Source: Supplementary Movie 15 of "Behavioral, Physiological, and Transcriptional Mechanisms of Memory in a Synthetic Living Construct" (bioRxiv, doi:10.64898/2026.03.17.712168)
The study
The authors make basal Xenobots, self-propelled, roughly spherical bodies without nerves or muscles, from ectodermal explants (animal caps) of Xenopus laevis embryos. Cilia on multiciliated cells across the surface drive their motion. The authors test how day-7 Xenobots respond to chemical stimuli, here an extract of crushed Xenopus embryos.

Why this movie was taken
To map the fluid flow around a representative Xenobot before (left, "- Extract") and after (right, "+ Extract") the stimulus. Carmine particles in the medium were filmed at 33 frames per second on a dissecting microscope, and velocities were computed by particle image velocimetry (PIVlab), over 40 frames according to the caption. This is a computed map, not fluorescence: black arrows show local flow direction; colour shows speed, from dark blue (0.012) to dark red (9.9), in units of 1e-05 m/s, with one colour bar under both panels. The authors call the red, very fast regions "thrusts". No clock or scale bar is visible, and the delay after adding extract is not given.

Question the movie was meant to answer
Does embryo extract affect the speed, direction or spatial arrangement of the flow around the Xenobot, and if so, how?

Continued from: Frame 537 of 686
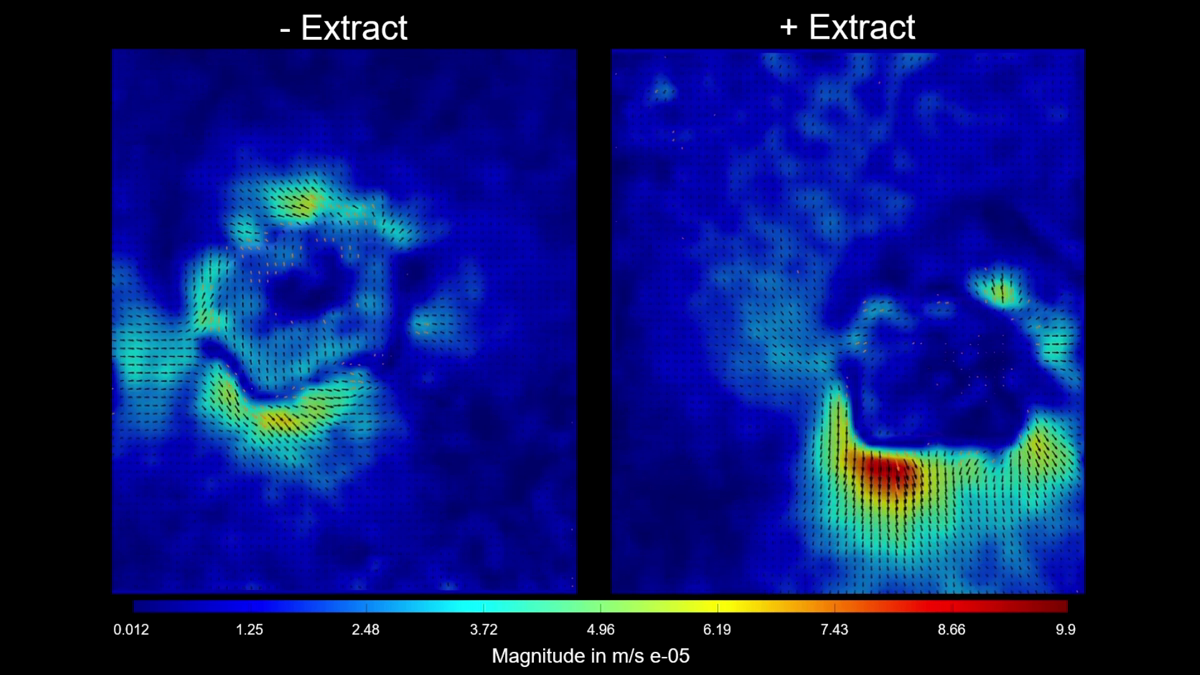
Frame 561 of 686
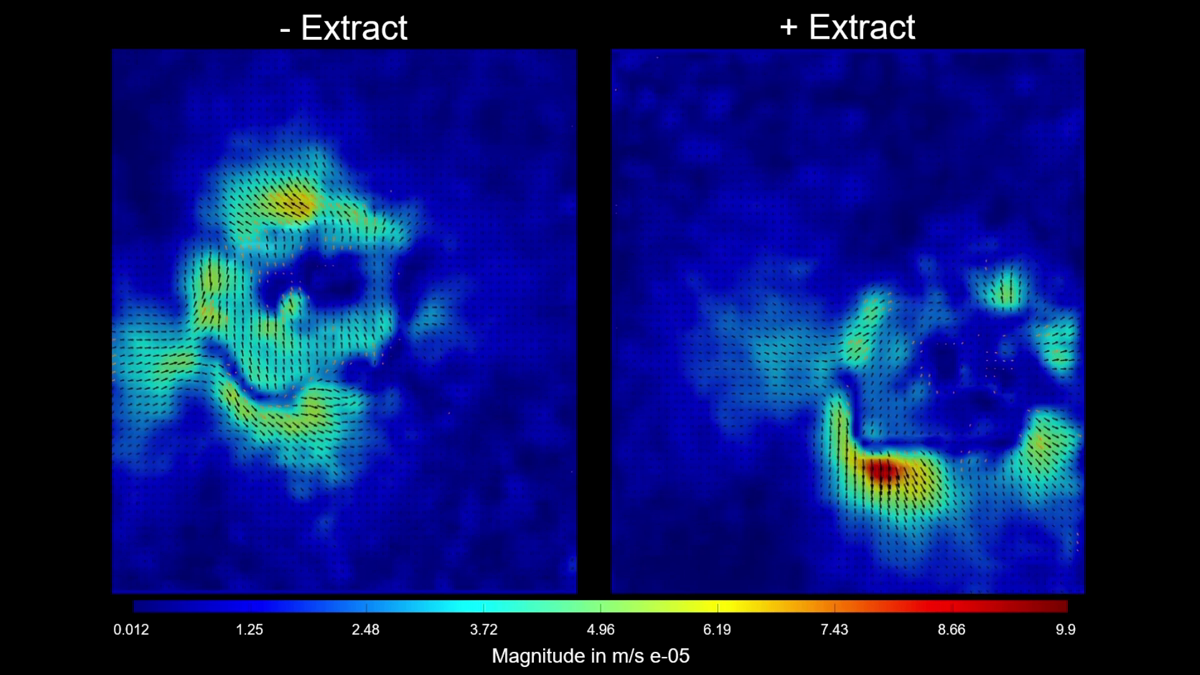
After extract, the Xenobot keeps its strongest pump running, but the thrust loses much of its reach in a single map update. Its core shrinks while still peaking near 95 µm/s on the same margin, and flow at the far end of the mapped field drops to well under half. The patchy motion far beyond the body disappears together with that long outflow, and the corner current, directed away from the thrust, re-forms along its flank near 55. Loss of a background drift explains little of this: typical distant water slows by only a few µm/s while the far outflow loses nearly 20, so the pumping stretch itself is probably pushing less water at this moment. The farther current holds near 60. The incoming stream shortens and again divides at the corner.

Before extract, the upper current rises to about 70, the side to about 65, and motion spreads over the body. The Xenobot moves more water around its rim here, still without one dominant thrust.

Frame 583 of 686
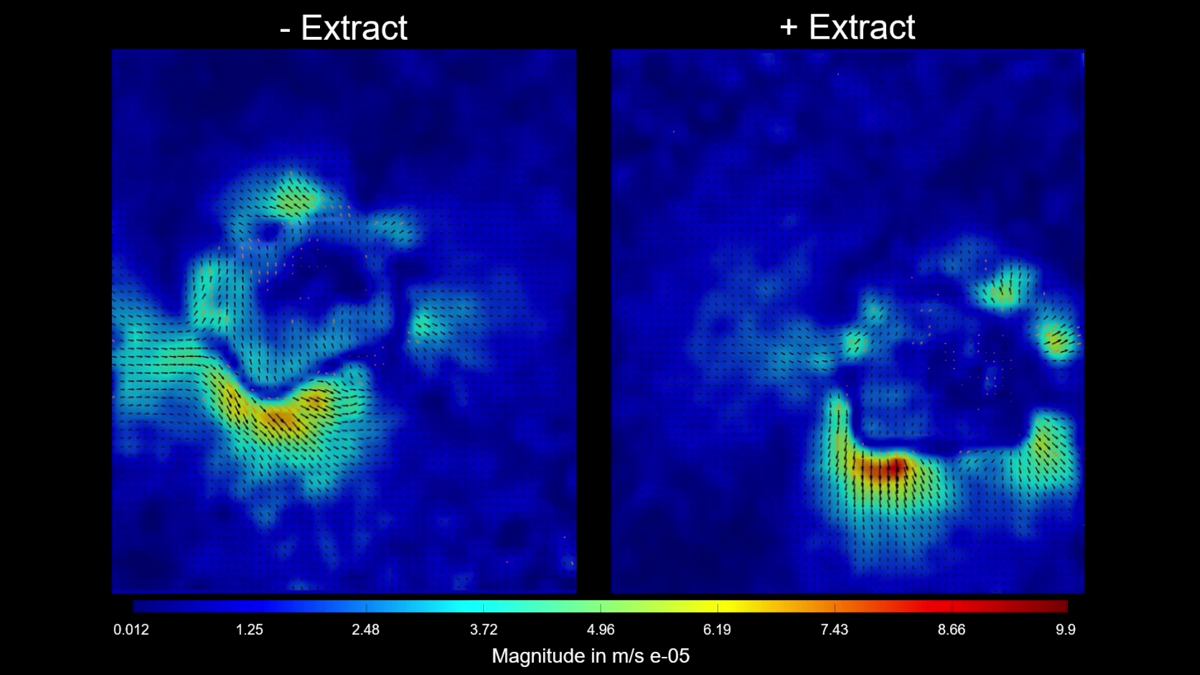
After extract, the Xenobot's pump surges once more and then contracts, still on the same margin. In the surge the thrust widens at the top of the scale, the adjoining edge climbs to about 70 µm/s, and outflow fills the mapped field beyond it, while the corner current weakens. At the next update a small core near 90–95 remains, the edge falls to about 50, and a small corner spot returns.

Distant water barely changes while the far outflow gains and then loses about 20 µm/s, so neither stage drift nor whole-field noise explains the surge. Edge, outflow and intake again swell and shrink together, which points to one pumping stretch whose total output swings from map to map. The upper flank holds near 60 throughout, so cells there probably vary separately.

Before extract, the upper current eases to about 55 as the lower outlet strengthens to about 75 and broadens. The tissue's output briefly becomes more lopsided without extract, though its peak stays below the thrust's.

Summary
A basal Xenobot moves water with multiciliated cells, whose anchored ciliary arrays set where and which way each stretch of surface pumps. Before extract, several outlets shared the output, mostly at 40–70 µm/s, with brief peaks of 75–80 (frames 147 and 583). After extract, one margin sustained an outward thrust, usually 85–99 µm/s, in every map from frame 1 to 583. It split into two peaks at 281, shifted its maximum at 453, made its largest surge between 485 and 507 and reversed it at once, but never left that margin. The thrust, the adjoining edge and the slow intake stream rose and fell together, as one pumping unit; the upper flank and corner current did not follow it. The film holds about 40 maps, roughly 1.2 seconds if frames are consecutive, and replays from frame 597. Most swings reverse at the next update, so they may reflect beat phase or sampling.

The untreated body swims away from its lower outlet: vectors over the tissue point that way at about 23 µm/s, and the whole flow pattern shifts with them. The treated pattern shifts roughly half as far in these maps.

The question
Yes for speed and spatial arrangement in this Xenobot, with causation unproven. Peak flow averaged about 90 µm/s after extract against 60 before, and was higher in all 40 maps, yet mean speed over the field hardly changed (about 11–12 µm/s). Extract is therefore associated with redistribution rather than more flow everywhere. The margin that already pumped outward strengthened, a second outlet farther along it appeared, and the upper current, about 45 µm/s before, fell below 20 on most of that side. Arrowheads show the dominant flow now leaving one margin instead of opposite sides. In the companion particle recording the same body keeps a similar outline and heading in both conditions, so in-plane turning is an unlikely explanation, although rolling or focus could contribute. Frames 147 and 583 show that untreated tissue can briefly pump near 75–80 µm/s, so the difference is one of degree and persistence. One Xenobot, no sham addition, no view of the switch and an unknown delay limit the conclusion.

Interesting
1. In both conditions, a slow lateral stream meets the body where two margin currents part (frames 1, 281 and 583). Extract may change pumping strength within a preserved ciliary layout; the authors report no overt change in single-cell beating at their temporal resolution, and in other Xenopus work a Wnt ligand doubled gliding speed with only about 20% faster beating [PMC9988884], so the number or coherence of beating cilia may matter more. Moderate confidence in the layout, low in the mechanism. Landmark the surface, map flow in three dimensions before and after extract, then stain cilia and basal bodies.

2. Edge, thrust and intake swing together and usually reverse within about 30 ms, while the upper flank varies separately (frames 379, 507 and 583). Neighbouring multiciliated cells may share a stroke rhythm along one margin. The companion ATP maps do not show this alternation, which makes it unlikely to be a general feature of the analysis. Low to moderate confidence, because the swings lie near the sampling limit. Film cilia at several hundred frames per second alongside flow, with calcium imaging to test whether these cells respond selectively.

3. A stronger thrust does not make the treated body faster. In the particle recording, it covers about three quarters of the untreated distance at first and nearly 90% later, if both run at the same rate, but along an oblique path. Redistributed thrust may therefore steer the body more than speed it up. Low confidence: one body, unknown playback rate. Track many freely suspended Xenobots against fixed dish marks, with sham additions, while measuring flow.

